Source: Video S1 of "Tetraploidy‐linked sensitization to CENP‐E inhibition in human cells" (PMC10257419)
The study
The authors compare human cell lines that differ in ploidy (number of chromosome sets), mainly HAP1 cells, and test how drugs that disturb mitosis, including inhibitors of the mitotic kinesin CENP-E and the microtubule stabiliser paclitaxel, affect their division and growth.

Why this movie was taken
It is the solvent control (DMSO, no drug) for diploid cells, to be compared with tetraploid and drug-treated cells. In these experiments diploid cells stably expressing histone H2B-EGFP were grown mixed with tetraploid cells expressing H2B-mCherry; this movie is captioned as showing the diploid H2B-EGFP cells. H2B-EGFP labels chromatin, so nuclei and chromosomes appear bright on a dark background; cell outlines and the spindle are not labelled. Single grayscale panel, widefield-type live fluorescence with a 20× objective at 37 °C, maximum projection. 16 frames; played at 1500× real time, but the frame interval is not stated and no clock is printed. Scale bar 10 µm.

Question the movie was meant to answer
How do the chromosomes of a diploid HAP1 cell behave through mitosis without drug, and how long does it take?

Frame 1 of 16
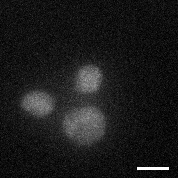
Three diploid HAP1 cells are in interphase here, each with its genome still packed as decondensed chromatin inside a nucleus. H2B-EGFP, built into nucleosomes, fills three smooth, rounded nuclei with no separate chromosomes or metaphase plate, although the noise and 20× optics could hide the first threads of prophase.

When such a cell enters mitosis, CDK1–cyclin B activity and condensins compact the chromatin, the nuclear envelope breaks down, and spindle microtubules capture the kinetochores. Known work shows that CENP-E, a plus-end-directed kinesin at kinetochores, carries chromosomes stranded near the poles to the spindle equator. The spindle checkpoint delays anaphase until kinetochores are properly attached; then APC/C triggers cohesin cleavage and the sister chromatids part. With only solvent present, CENP-E and microtubule dynamics should be intact, so this movie sets the baseline for how completely and quickly chromosomes align and separate, against tetraploid and drug-treated cells.

The nuclei differ: two are compact, about 8–10 µm across, while the third is about 12–13 µm and dimmer per unit area. The larger one may be later in the cycle, with replicated DNA, or simply flatter; size alone cannot settle this or show which cell will divide first.

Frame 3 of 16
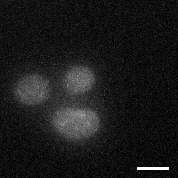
All three cells are still in interphase, with nuclei intact and H2B-EGFP spread through them, and no chromosome arms or metaphase plate have formed. The large nucleus has changed shape from nearly round to an oval of about 15 × 10 µm, and its chromatin signal is slightly stronger, by roughly a tenth, while its texture is no clearer than before. That rise could be the first stage of prophase compaction, but deformation by the cytoskeleton or neighbouring cells, or a small focus change, could produce the same shape and brightness.

The two small nuclei have broadened and dimmed, the left one most clearly: its area grows by about 40% while its total histone signal stays the same. The same histone spread over a larger area fits chromatin decondensing and nuclei importing protein as they grow, as other cells do in early G1. They may be recent sisters, though flattening or defocus could contribute.

The left nucleus also moves relative to its neighbours, so its cell is probably shifting or its nucleus being repositioned; part of the group's common displacement could be stage drift.

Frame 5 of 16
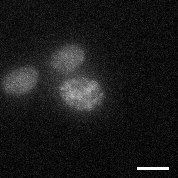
The largest cell is now most likely in prophase, condensing its replicated chromosomes while its two neighbours stay in interphase. Its H2B-EGFP has gone from nearly even to coarse, bright clumps with darker gaps, most of the change coming late in the interval. Blur or noise alone is unlikely, since the two small nuclei in the same field remain smooth. This supports the earlier hint of compaction and a G2 cell rather than merely a flatter one. Condensin, activated by CDK1–cyclin B, probably folds the chromatin into thicker fibres, so histone crowds into less space.

The chromatin still fills a rounded territory of about 13–14 × 10–11 µm, with no plate. Whether the nuclear envelope has broken down cannot be told without an envelope marker.

This nucleus also slides about 5 µm past the upper small one, mostly sideways, so their centres come less than 2 µm closer, yet the gap between them closes and they nearly touch. It moves relative to both neighbours, so this is more than shared drift. The cell may be rounding up and loosening its adhesions, but its outline is unlabelled.

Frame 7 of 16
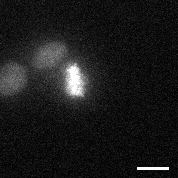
The dividing cell has gone through prometaphase and gathered its chromosomes into a metaphase plate. Its H2B-EGFP first collapsed from the rounded prophase territory into a loose, uneven band about 12 µm long, then packed into a much brighter bar of roughly 10–11 × 5–6 µm. This confirms the prophase reading, and the envelope must have opened by the time the band formed, since spindle microtubules need access to kinetochores. Motors including CENP-E, together with microtubule turnover, probably brought the chromosomes to the equator. No separate chromatin lies at either presumed pole. In the companion movie of a CENP-E-inhibited diploid cell, stranded polar chromosomes do stand out, so their absence here is meaningful, although the bar's thickness may reflect tilt or unfinished alignment.

The plate also turned by about 30° as it tightened. The spindle was probably rotating, perhaps pulled by cortical dynein on astral microtubules, although the whole rounded cell could have turned. The sister chromatids have not visibly separated, and both neighbours remain in interphase.

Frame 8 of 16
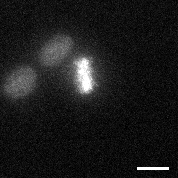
The dividing cell is holding its chromosomes in metaphase, and the plate is at most slightly tidier than before. The H2B-EGFP bar is now about 11 µm long and 4.5 µm wide, marginally longer and narrower, which would fit the last chromosomes settling at the equator, though a small change in tilt or focus could do the same. No gap runs along the bar, so the sister chromatids have not visibly parted. The small projections at its corners are probably chromosome arms at the plate's rim; no separate chromatin mass lies toward either presumed pole.

The plate has almost stopped turning, suggesting that the spindle has found a fairly stable orientation. Underneath, kinetochores are probably completing or maintaining bi-oriented attachments while the checkpoint is being satisfied or APC/C is already acting on securin and cyclin B; H2B cannot distinguish these.

Both neighbours remain in interphase. Much of the group's shared displacement could be stage drift.

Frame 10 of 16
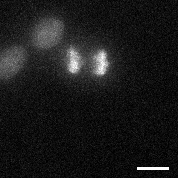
The dividing cell has passed from metaphase into anaphase and is moving two matching sets of sister chromatids apart. The plate first tightened into its narrowest, brightest form, about 12 by 4 µm, supporting the idea that chromosomes were still settling at the equator. It then split within a single frame step into two bars, each about 8 µm long, with centres 8–9 µm apart.

Such a synchronous split fits APC/C destroying securin and cyclin B, freeing separase to cut cohesin on all chromosomes almost at once. Shortening kinetochore microtubules and an elongating spindle probably both pull the sets apart, but unlabelled poles hide their shares. Each bar is dimmer than the plate, as expected when the chromatin is halved.

The sets part roughly perpendicular to the old plate, so the spindle kept its orientation. No lagging chromosome or bridge is resolved between them, although one thin strand could be lost in the haze. A cleavage furrow would be invisible with H2B alone. Both neighbours remain in interphase.

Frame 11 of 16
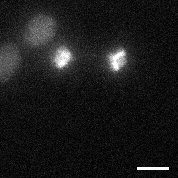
The dividing cell has carried its two chromosome sets on to late anaphase or early telophase, doubling their centre-to-centre distance from about 8 to 17 µm in one frame step. That exceeds what kinetochore microtubules could achieve by shortening inside a typical spindle of 10–12 µm, so anaphase B elongation probably dominates now: sliding of overlapping midzone microtubules and dynein pulling on the asters, perhaps with the daughters moving apart. The axis has barely turned.

Each set has shortened from a bar of about 8 µm into a brighter cluster of roughly 7 × 5 µm. The more distant one forms a V opening away from its sister, as expected when chromosomes curl around the pole. In other human cells, chromosomes compact further and cluster in late anaphase before the envelope re-forms; tilt could add to the shortening.

No bulky lagging chromosome lies between the sets, but a faint, short streak of H2B signal stands just above the haze midway between them. It could be a trailing arm or thin chromatin thread, or histone H2B without DNA at the central spindle, where H2B has been found in other dividing human cells (PMC6912571); at this noise level it is tentative.

The upper neighbour shifts about 2.5 µm away from the division site and the lower one, partly out of view, about 1 µm. The elongating cell may push them, though stage drift may contribute.

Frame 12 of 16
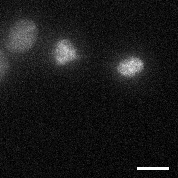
The two daughters are now in telophase, turning their compact chromosome clusters back into nuclei. In each, H2B-EGFP has dimmed and spread from a dense, angular mass into a more even, rounded body of about 7–8 × 6–8 µm, and the V-shaped arms of the more distant set are gone. Phosphatases, freed by cyclin B loss, are probably reversing mitotic phosphorylation, so chromatin loosens while membrane seals around it and nuclear import resumes. Both daughters change together, supporting this over a focus shift.

Their centres are now about 21 µm apart, a gain of only 4 µm after the earlier 9 µm, so fast spindle-driven separation is ending. What drives the remaining gain, late spindle elongation or movement of the daughter cells, H2B cannot show. The nearer nucleus tapers to a point about 1 µm long aimed at its sister, which could be a trailing arm or the root of a thin thread, but the streak midway between the sets is no longer detectable and no continuous bridge or micronucleus is resolved.

Both neighbours remain in interphase, the lower one now mostly outside the field; the upper one moves about 6 µm outward while the nearer daughter barely shifts, so stage drift alone cannot explain it.

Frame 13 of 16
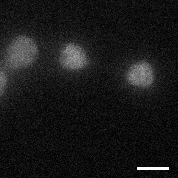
The two daughters are leaving telophase for early G1, with their chromatin decondensing inside nuclei that are rounding and enlarging. Both nuclei have grown to about 8–8.5 µm across, and their H2B-EGFP is dimmer and smoother, as expected when the same histone spreads through a larger volume. Nuclear import is probably driving this swelling through re-formed envelopes, although neither is labelled. The nearer daughter's taper is blunter but still present, a bulge of about 0.7 µm pointing at its sister, so a late-retracting arm or a thin tether remains possible. No continuous bridge or micronucleus is resolved.

Their centres are only about 1 µm farther apart, at roughly 22 µm, so spindle-driven separation has essentially ended. The daughters now resemble the two small neighbours at the start, which supports the idea that those were recent sisters in early G1.

Both neighbours, the lower one only a sliver at the field's edge, shift about 5 µm in the same direction, and the daughters move less and at a different angle. Stage drift probably combines with real cell movement, so the upper neighbour's earlier outward shift is weak evidence of pushing.

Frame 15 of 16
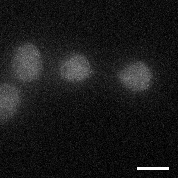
The two daughters are continuing into early G1, their chromatin loosening as their nuclei swell. Both nuclei have grown from about 8–8.5 to 9–10 µm across, and their H2B-EGFP is again dimmer and more even, which fits continued nuclear import and chromatin decondensation. The nearer nucleus keeps a small point aimed at its sister, and the distant nucleus now also bulges slightly toward it. A thin chromatin tether would draw out both nuclei this way, but so could reshaping of the cells near the midbody; no thread is detectable across the gap and no micronucleus is resolved.

The nuclei are now moving back toward each other, their centres going from about 22 to 19 µm apart. In other cultured cells, daughters respread after furrowing and nuclei recentre, often while a midbody still links the sisters; either could act here, but outlines and midbody are unlabelled.

The nearer daughter and upper neighbour shift together by about 3–4 µm, the lower neighbour moves farther, and the distant daughter barely follows, so stage drift alone cannot explain it. Both neighbours remain in interphase; the upper nucleus has become more oval, perhaps deformed as its cell moves.

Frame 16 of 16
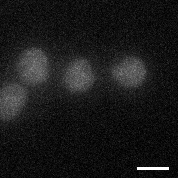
The two daughters are now early G1 cells drawing back together, their nuclear centres closing from about 19 to 16 µm, faster than before. The distant daughter's nucleus moves about 2.5 µm toward its sister while the nearer daughter and both neighbours move roughly the other way, so stage drift alone cannot explain it. Nuclei recentring as the cells respread, perhaps still tethered by a midbody, would fit, as would group contraction or migration.

Both nuclei are slightly larger, about 10 µm across, with dim, even H2B-EGFP, so swelling and decondensation are probably slowing. The nearer nucleus is now slightly longer across the old division axis, perhaps because its cell is reshaping, and the distant one still bulges a little toward its sister.

Each daughter has a single nucleus with no resolved micronucleus or continuous bridge, so the drug-free division sent the bulk of the chromatin cleanly to two daughters; the faint late-anaphase streak and the points between the nuclei leave a thin thread possible. About four frame steps separated the loose prometaphase band from anaphase, but without the interval that cannot be given in minutes. Neither neighbour showed any sign of mitosis, although the lower one was largely out of view for a time.

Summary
A diploid HAP1 cell packs its replicated genome into chromosomes, aligns them on a spindle, and holds sister chromatids together until the checkpoint allows separase to cut cohesin. H2B-EGFP shows only the chromatin, so the roles of CDK1, CENP-E, APC/C and microtubules are inferred from other work. Times are frame numbers, as no clock is given.

Three cells began in interphase. The one with the largest nucleus condensed its chromatin by frame 5, gathered it into a loose band by frame 6 and a metaphase plate by frame 7, and tightened that plate through frame 9. The sister sets were apart by frame 10, 8–9 µm between centres and each with half the plate's signal, and about 17 µm apart by frame 11, which implies spindle elongation. From frame 12 the clusters rounded, dimmed and swelled, probably as envelopes re-formed and nuclear import resumed. By frame 16 each daughter had one nucleus about 10 µm across. Neither neighbour entered mitosis in view; the lower one was largely out of the field in frames 12–14.

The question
The movie answers this partly. It shows the chromosome behaviour well for one cell: condensation (frame 5), alignment (frames 6–9), a synchronous split (frame 10), wide separation (frame 11) and return to two single nuclei (frames 12–16). No polar chromosome appears, and that absence counts, because polar chromosomes are plain in the companion movie of a CENP-E-inhibited diploid cell. No bulky laggard, continuous bridge or micronucleus is resolved, but a faint streak lies midway between the sets in frame 11, so a thin thread cannot be excluded.

Duration is known only in frames. If the envelope broke down between frames 5 and 6, anaphase, which began between frames 9 and 10, followed three to five steps later. One step equals 1500 s divided by the playback frame rate; at five frames per second, for example, that would be 5 min, giving 15–25 min. In other work most diploid HAP1 cells entered anaphase by 35 min after envelope breakdown (PMC7408703). One cell gives no average or spread.

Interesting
1. The daughter nuclei separated to about 22 µm (frame 13), then returned to about 16 µm (frame 16), whereas the daughters in the tetraploid control movie kept moving apart, to about 32 µm. Respreading, nuclear recentring or a midbody tether could draw them together. The approach is certain, the cause is not, and one cell of each ploidy cannot show a ploidy effect. Label membrane, tubulin and midbody, then cut the midbody by laser.

2. The nearer daughter kept a point aimed at its sister (frames 12–15), the distant one bulged back (frames 15–16), and a faint streak lay between the sets in frame 11. A thin chromatin thread would explain all three, but H2B also gathers without DNA at the central spindle and midbody (PMC6912571), and cell reshaping could draw out the nuclei. This is tentative. Image at higher resolution with a DNA dye and a bridge marker such as BAF or PICH.

3. The plate turned about 30° while forming (frames 6–7), then nearly stopped, and anaphase followed its axis. Cortical dynein may orient the spindle using adhesions or neighbours. I am fairly sure of the turn, but the whole cell could have rotated. Image spindle poles and cortex, deplete LGN or NuMA, and compare isolated cells.

4. The neighbours' small, bright nuclei broadened and dimmed much as the new daughters' did, the left one with its total signal unchanged. They may be recent sisters in early G1, and the dividing cell perhaps a slower relative, so cycle timing would vary within one clone. This is tentative, since flattening could mimic it. Track lineages from earlier with a FUCCI reporter.

